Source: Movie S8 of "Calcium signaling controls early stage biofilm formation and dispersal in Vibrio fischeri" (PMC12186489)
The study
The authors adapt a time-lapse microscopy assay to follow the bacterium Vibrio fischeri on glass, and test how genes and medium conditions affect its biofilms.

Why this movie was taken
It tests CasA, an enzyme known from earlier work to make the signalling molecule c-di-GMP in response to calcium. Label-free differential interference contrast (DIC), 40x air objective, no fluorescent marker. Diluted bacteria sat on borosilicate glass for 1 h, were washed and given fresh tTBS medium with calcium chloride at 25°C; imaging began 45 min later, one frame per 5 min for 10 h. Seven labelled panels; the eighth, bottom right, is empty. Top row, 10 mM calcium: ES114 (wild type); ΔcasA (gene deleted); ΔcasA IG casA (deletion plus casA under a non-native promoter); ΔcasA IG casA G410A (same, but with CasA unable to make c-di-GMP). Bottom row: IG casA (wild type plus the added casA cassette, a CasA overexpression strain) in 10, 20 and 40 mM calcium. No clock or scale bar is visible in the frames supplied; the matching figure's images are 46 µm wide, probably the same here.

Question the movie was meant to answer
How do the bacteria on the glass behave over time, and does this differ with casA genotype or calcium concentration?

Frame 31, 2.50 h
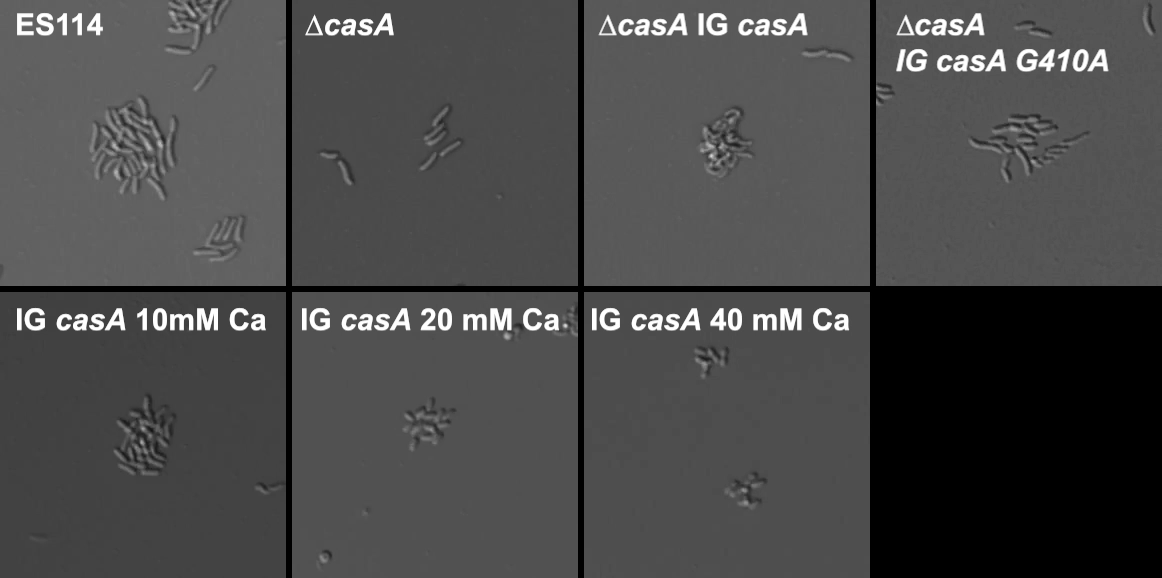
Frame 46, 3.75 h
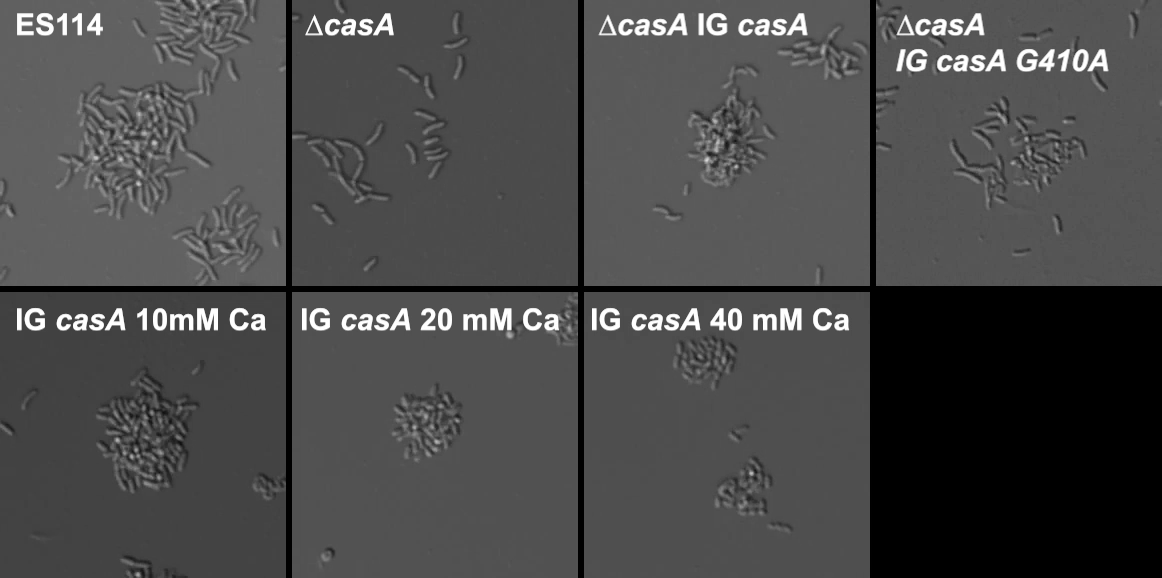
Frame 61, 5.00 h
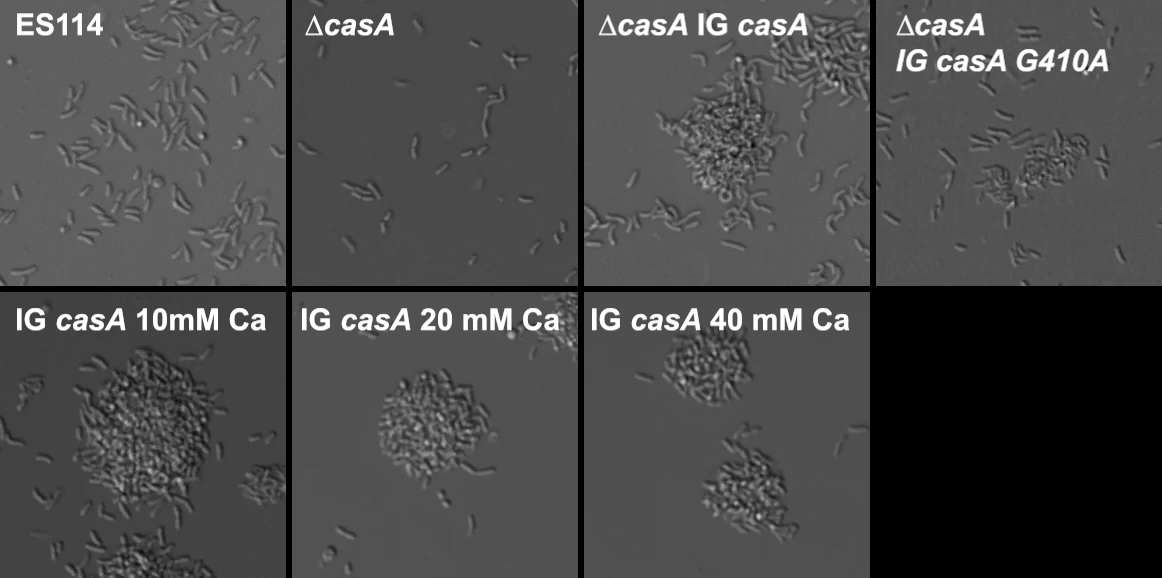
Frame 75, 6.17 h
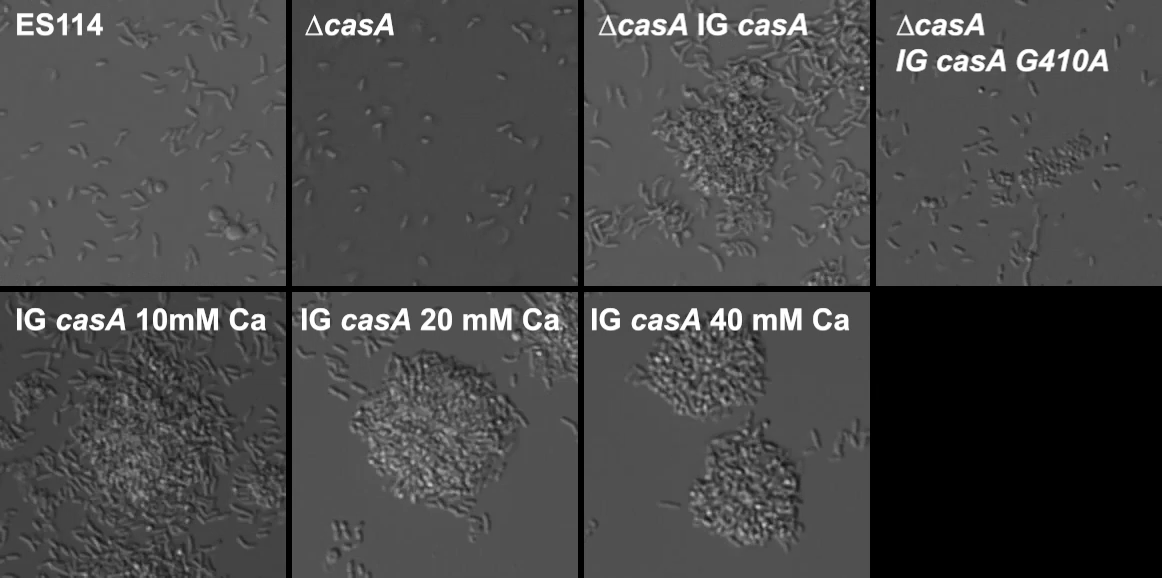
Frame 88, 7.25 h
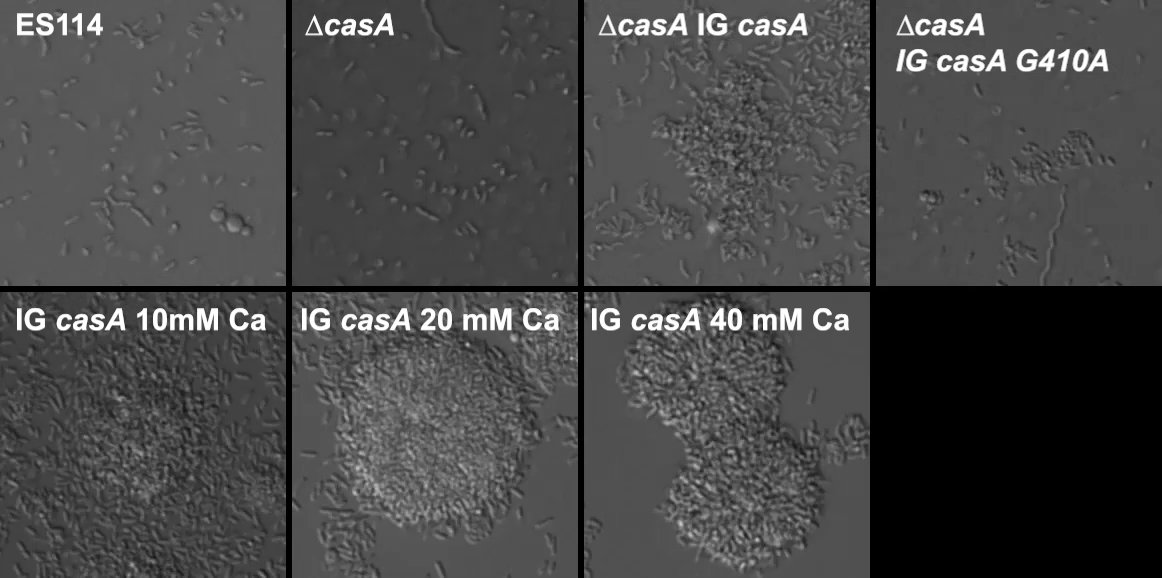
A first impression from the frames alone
Release comes within about an hour across genotypes at 10 mM calcium, but its outcome changes from loss to a retained carpet. Frames: most ΔcasA rods leave at 4.25-4.33 h, G410A loses fringe at 4.50-4.67 h, and wild type loses about two-fifths of its cover at 4.92-5.00 h. At about 5.4 h, overexpressing cells in 10 mM calcium begin to spread, but they stay on the glass as a carpet around a dense centre. Inference: a cue that does not require CasA may start release, while CasA's c-di-GMP sets how long release is delayed and whether freed cells leave or only slide. Different local densities could also produce this order.

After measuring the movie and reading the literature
Bacteria lacking CasA also let go together
Glass-attached Vibrio fischeri that lack the calcium-sensing enzyme CasA still let go within about five minutes across the one field filmed, and small steps in the paper's plots suggest this happens earlier than in wild type in all three experiments, so CasA may not be needed to trigger release; the cause is untested.

Do bacteria without CasA merely fail to hold on, or let go on a schedule like wild type? The decisive tests, medium refreshment, many fields per well and a c-di-GMP reporter, cannot be run on these files, so the cause is untested.

What is seen: in the single ΔcasA field, cover falls about 70% between 4.25 and 4.33 h. This is the largest of 92 one-frame changes, and all four quadrants fall. Defocused cells appear above the glass afterwards. Wild type loses 30-37% at 5.00 h, also in four of four quadrants. The catalytically dead G410A strain loses its fringe more gradually; its largest step, 20%, barely exceeds later fluctuations. Frame repeats, drift and focus do not explain the drops.

'Across genotypes' is too wide: three of five strains at 10 mM calcium show a loss. The overexpressor only gains cover, and the complemented strain, which the first reader left out, plateaus without release. The four-step order is also unsafe, because the panels probably come from different days (inference from Fig 8B, D and F), and wild type varies by about an hour.

The paper's plots carry the key part. In three of three experiments the small ΔcasA mean steps down at about 4.2-4.6 h, 0.7-1.1 h before wild type on the same day (by eye, near the axis floor). G410A steps clearly in two of three, with inconsistent lead. The text calls ΔcasA a failure of stable attachment and does not mention a joint release.

Two further single fields point the same way. Wild type given EGTA resettles and then loses most newly settled cells at 6.67-6.75 h; hourly images in Fig 7 cannot show this. Without added calcium, a cluster at 4 h is mostly gone at 5 h. But the EGTA loss comes later than its control, which speaks against a simple rule that less signal means earlier release.

My reading: a cue that does not need CasA can start release, and CasA-made c-di-GMP governs retention. The authors propose that a timed fall in signalling through CasA triggers dispersal; release in ΔcasA argues against that being necessary. Other cyclases could still supply c-di-GMP, and a separate onset of swimming in ΔcasA is not excluded, since CasA restrains motility. Retention by overexpression and its plateau are already reported. Four searches found no report of timed ΔcasA release.

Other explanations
1) Ordinary turnover of loosely held ΔcasA cells (20%). For: persistence only 68-84% beforehand, later falls of -25 to -39%. Against: -70% in all four quadrants is the largest of 92 steps, and plotted means step in 3 of 3 experiments.
2) Separate causes: onset of swimming or weak adhesion in ΔcasA, regulated dispersal in ES114 (30%). For: CasA mediates calcium's inhibition of motility (PMC8576532); defocused cells follow the loss. Against: similar speed, similar clock. Not excluded; a general onset of motility could itself be the shared cue. 
3) Oxygen, nutrient or well density as the cue: a form of the main reading, not an alternative to it; untested. Autoinducers are excluded by the authors.
4) The order across panels is partly a composite of different days (75%, inference): movie ES114 (5.00 h) matches Fig 8B; G410A (4.67 h) matches Fig 8F, where ES114 drops at about 4.7 h; IG casA belongs with Fig 8D, where ES114 drops at about 5.7 h. This undermines the four-step order, not the single events.
5) Focus, drift or splice: under 3%.

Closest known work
Nearest, opened: PMC12186489 (source). Same: ES114 coordinated release, retention by casA overexpression, plateau near ES114's dispersal time, and the plotted ΔcasA and G410A traces. Left as new: reading those small steps as a coordinated release that does not need CasA and precedes wild type, plus the late synchronous loss in EGTA. PMC8576532 (opened, passages only): CasA makes c-di-GMP in response to calcium, promotes cellulose biofilm and inhibits motility; the passages read contain no timed release. Not opened, abstract openings only: PMC7768729 (V. cholerae dispersal screen: signalling, matrix digestion, motility), PMC8079147 (polyamine control of V. cholerae dispersal, a precedent for an external cue), PMC9426504 and PMC11575326 (V. fischeri c-di-GMP strains and enzymes).

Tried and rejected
Focus or stage jump: rejected (shift at most 1 px, panels drop at different frames). Repeated frames: none. Overexpressor spread as a release event: rejected (no cover loss, persistence 95-99%). Local departure of one clump: rejected, 4 of 4 quadrants fall in ΔcasA, ES114 and EGTA. G410A as a sharp step: not upheld (-20% against later -16%). Strict order across four panels: not accepted (probably different days; ES114 varies by about an hour). Movie S2 triple mutant: label overlaps the measured area, not used for timing. 20 and 40 mM traces of a check discarded (zero threshold).

